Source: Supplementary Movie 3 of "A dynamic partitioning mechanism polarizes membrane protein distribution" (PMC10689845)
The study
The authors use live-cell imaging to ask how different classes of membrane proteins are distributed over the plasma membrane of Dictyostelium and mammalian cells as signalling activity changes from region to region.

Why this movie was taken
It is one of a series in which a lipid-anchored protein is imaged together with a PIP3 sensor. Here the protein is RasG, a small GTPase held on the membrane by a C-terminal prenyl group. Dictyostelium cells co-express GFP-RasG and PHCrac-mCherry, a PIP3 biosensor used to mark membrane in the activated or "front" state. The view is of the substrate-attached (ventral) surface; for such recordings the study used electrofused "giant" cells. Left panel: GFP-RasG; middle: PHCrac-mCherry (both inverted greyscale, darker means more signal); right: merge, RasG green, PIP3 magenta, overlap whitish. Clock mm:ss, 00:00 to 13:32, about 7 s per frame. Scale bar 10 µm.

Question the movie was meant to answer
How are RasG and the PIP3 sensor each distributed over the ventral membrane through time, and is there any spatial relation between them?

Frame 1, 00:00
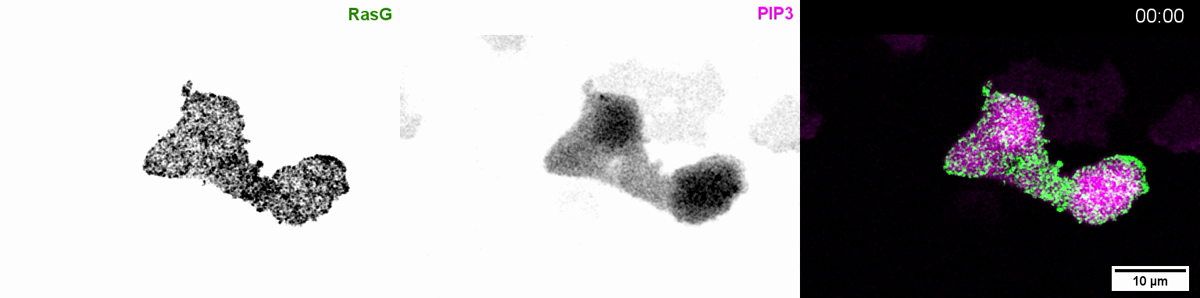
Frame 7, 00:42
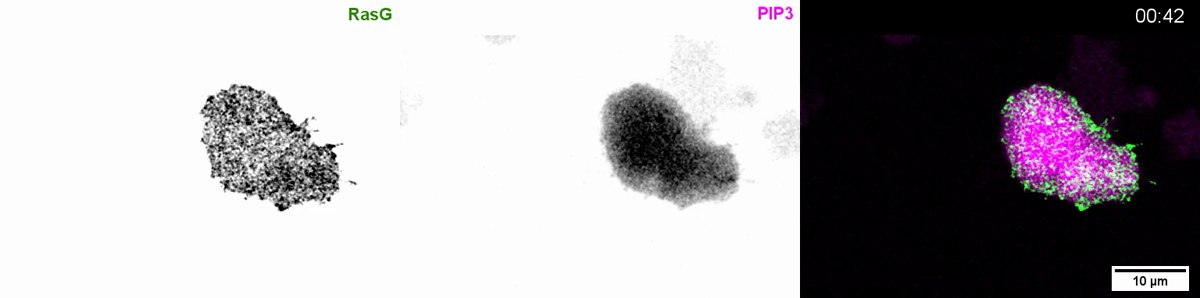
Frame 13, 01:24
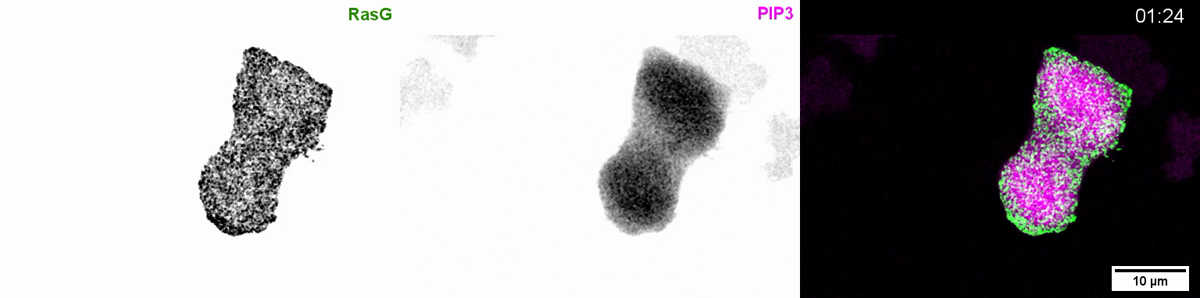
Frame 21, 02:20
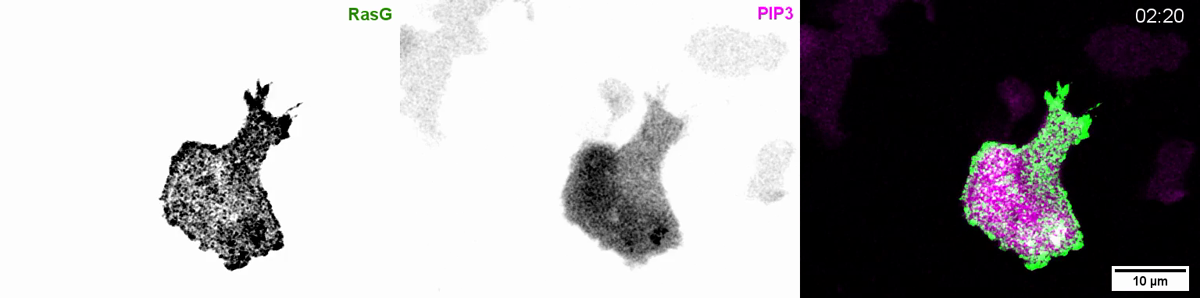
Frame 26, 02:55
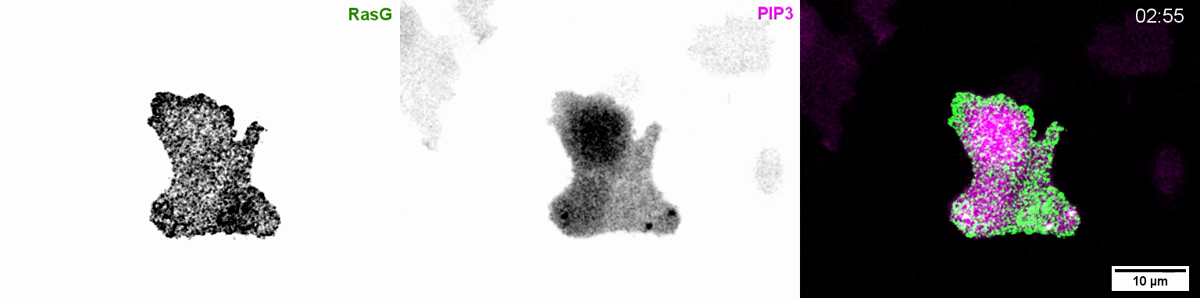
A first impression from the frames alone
RasG protein is sparser in the PIP3-rich fronts where Ras signalling is expected to be strongest. Frames show RasG over the whole ventral membrane but denser where PHCrac is low. By the notes' measurements it is typically 1.4-1.5-fold denser there, and the bias follows each front as it turns, splits or dies. Ras activates PI3K at fronts (established), so the front would have the least substrate protein where activation is expected. Inference: sorting and GTP-loading are separate, and front activation per RasG molecule must be steep enough to overcome the depletion. Depletion could even act as a brake on front growth. The even receptor cAR1 shows much weaker contrast in a companion recording, so thickness or lifting alone is a poor explanation.

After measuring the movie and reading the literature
Ras protein is scarcer where Ras signalling peaks
On the underside of one crawling amoeba, RasG protein looks about a quarter dimmer wherever the cell is "switched on"; this is real, but the source paper already reports it, calls it paradoxical, and suggests it may damp the signal.

What this movie cannot test comes first. It has no inert membrane dye, no sensor for active Ras beside RasG, and one usable cell. So it can show where tagged RasG is, not why, nor what that does to signalling.

What is seen: RasG coats the attached membrane unevenly, and is dimmer wherever the PIP3 sensor is high. All 7 front patches that I could follow for at least three frames were dimmer than their surroundings, by medians of 1.17 to 1.45. Across the inner footprint the back/front ratio was above 1 in 114 of 114 usable frames, median 1.32, and 1.31 after matching distance from the rim. The opposition is tightest within one frame and fades by six to eight, so it travels with the front; a rotated PIP3 map gives the opposite sign.

Several measurements cut the claim down. Only 41 of 117 frames reach the reader's "typical" 1.4. With the bright rim included, raw pixel correlation is near zero and negative in only 51 of 117 frames. The supposedly even receptor cAR1 also dips, in 16 of 16 tracked fronts, by about 1.10. If that is optical, perhaps a quarter to a third of the RasG contrast is too. The other two lipid-anchored proteins I measured share the sign, but there was no second RasG movie.

Sorting within the membrane remains the best explanation, at about 75%. In the paper, cytosolic RasG stays flat in 15 stimulated cells (Fig. 3h), against release. But its Latrunculin figure does not include RasG, its photoconversion and single-molecule work is on other proteins, and RasG is not paired with the active-Ras sensor in the figures viewed. My own test of redistribution was inconclusive, leaning against: the back did not become denser as fronts grew.

The reader's further inference only partly holds. Low RasG with high active Ras is a fair inference across separate cells (Supp. Fig. 5). "Steep" activation does not follow from a 1.3-fold shortage, and the brake is untested.

It is also not new. The legend, Results, Fig. 1g-j (15 cells), Fig. 3g,h and Supplementary Figs 2c and 3h report this localisation. The Discussion calls these proteins "paradoxically activated in front-state regions" and suggests that moving to the back may "counteract activation at the front". Another paper described RasG as even along the membrane (PMC10806400). All that is left is a measured active fraction per RasG molecule, which these data cannot give.

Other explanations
1) Optical or geometric (lifting, focus, thickness): for, cAR1 dips in 16/16 fronts at about 1.10; against, RasG contrast is larger (7 fronts, 1.17-1.45). Sole cause about 12%; a minor contributor, about 65%. 2) Release from the membrane at fronts: for, inner RasG falls as fronts cover more area (Spearman -0.44) and back density does not rise (-0.30); against, flat cytosolic RasG in 15 stimulated cells (Fig. 3h). About 8%. 3) Bleed or merge artefact: separate panels; rotated null positive. About 1%. 4) Overexpressed GFP-RasG behaving unlike native protein: no knock-in or endogenous RasG control found by text search; this would not undo the observation, but limits it to the tagged protein.

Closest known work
PMC10689845 (source; opened): same observation, same movie, same paradox, same brake speculation. Left as new: only the unmeasured idea of active fraction per RasG molecule. PMC10806400 (opened at passages): extrachromosomal RasG described as even along the membrane including the forming phagosome; differs in structure and conclusion. PMC6432713 (opened at passages): Ras-GTP and PI3K2/PIP3 waves coincide; no total RasG map in those passages. PMC5154761 (opened at passages): active Ras/PIP3 patches; no total RasG map in those passages. PMC10622456 (not opened; search abstract only): prenylated polybasic tails sort lipids in simulation.

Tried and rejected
Rim geometry as cause (depth matching and partial correlation leave the effect). Misregistration or chance (rotated map has opposite sign). Long-lasting footprint (correlation gone by 6-8 frames). Drift or bleaching (inner mean RasG against time rho -0.05). Clipping and saturation change size, not sign. Redistribution against loss: inconclusive and, if anything, against simple two-pool redistribution; dorsal membrane not imaged and only 6 frames at each extreme of front coverage. My first statement that the cAR1 dip is minor was too generous: it recurs in 16/16 tracked fronts. Patch tracking is crude: patches that merge keep one label (one 'episode' spans frames 36-104).

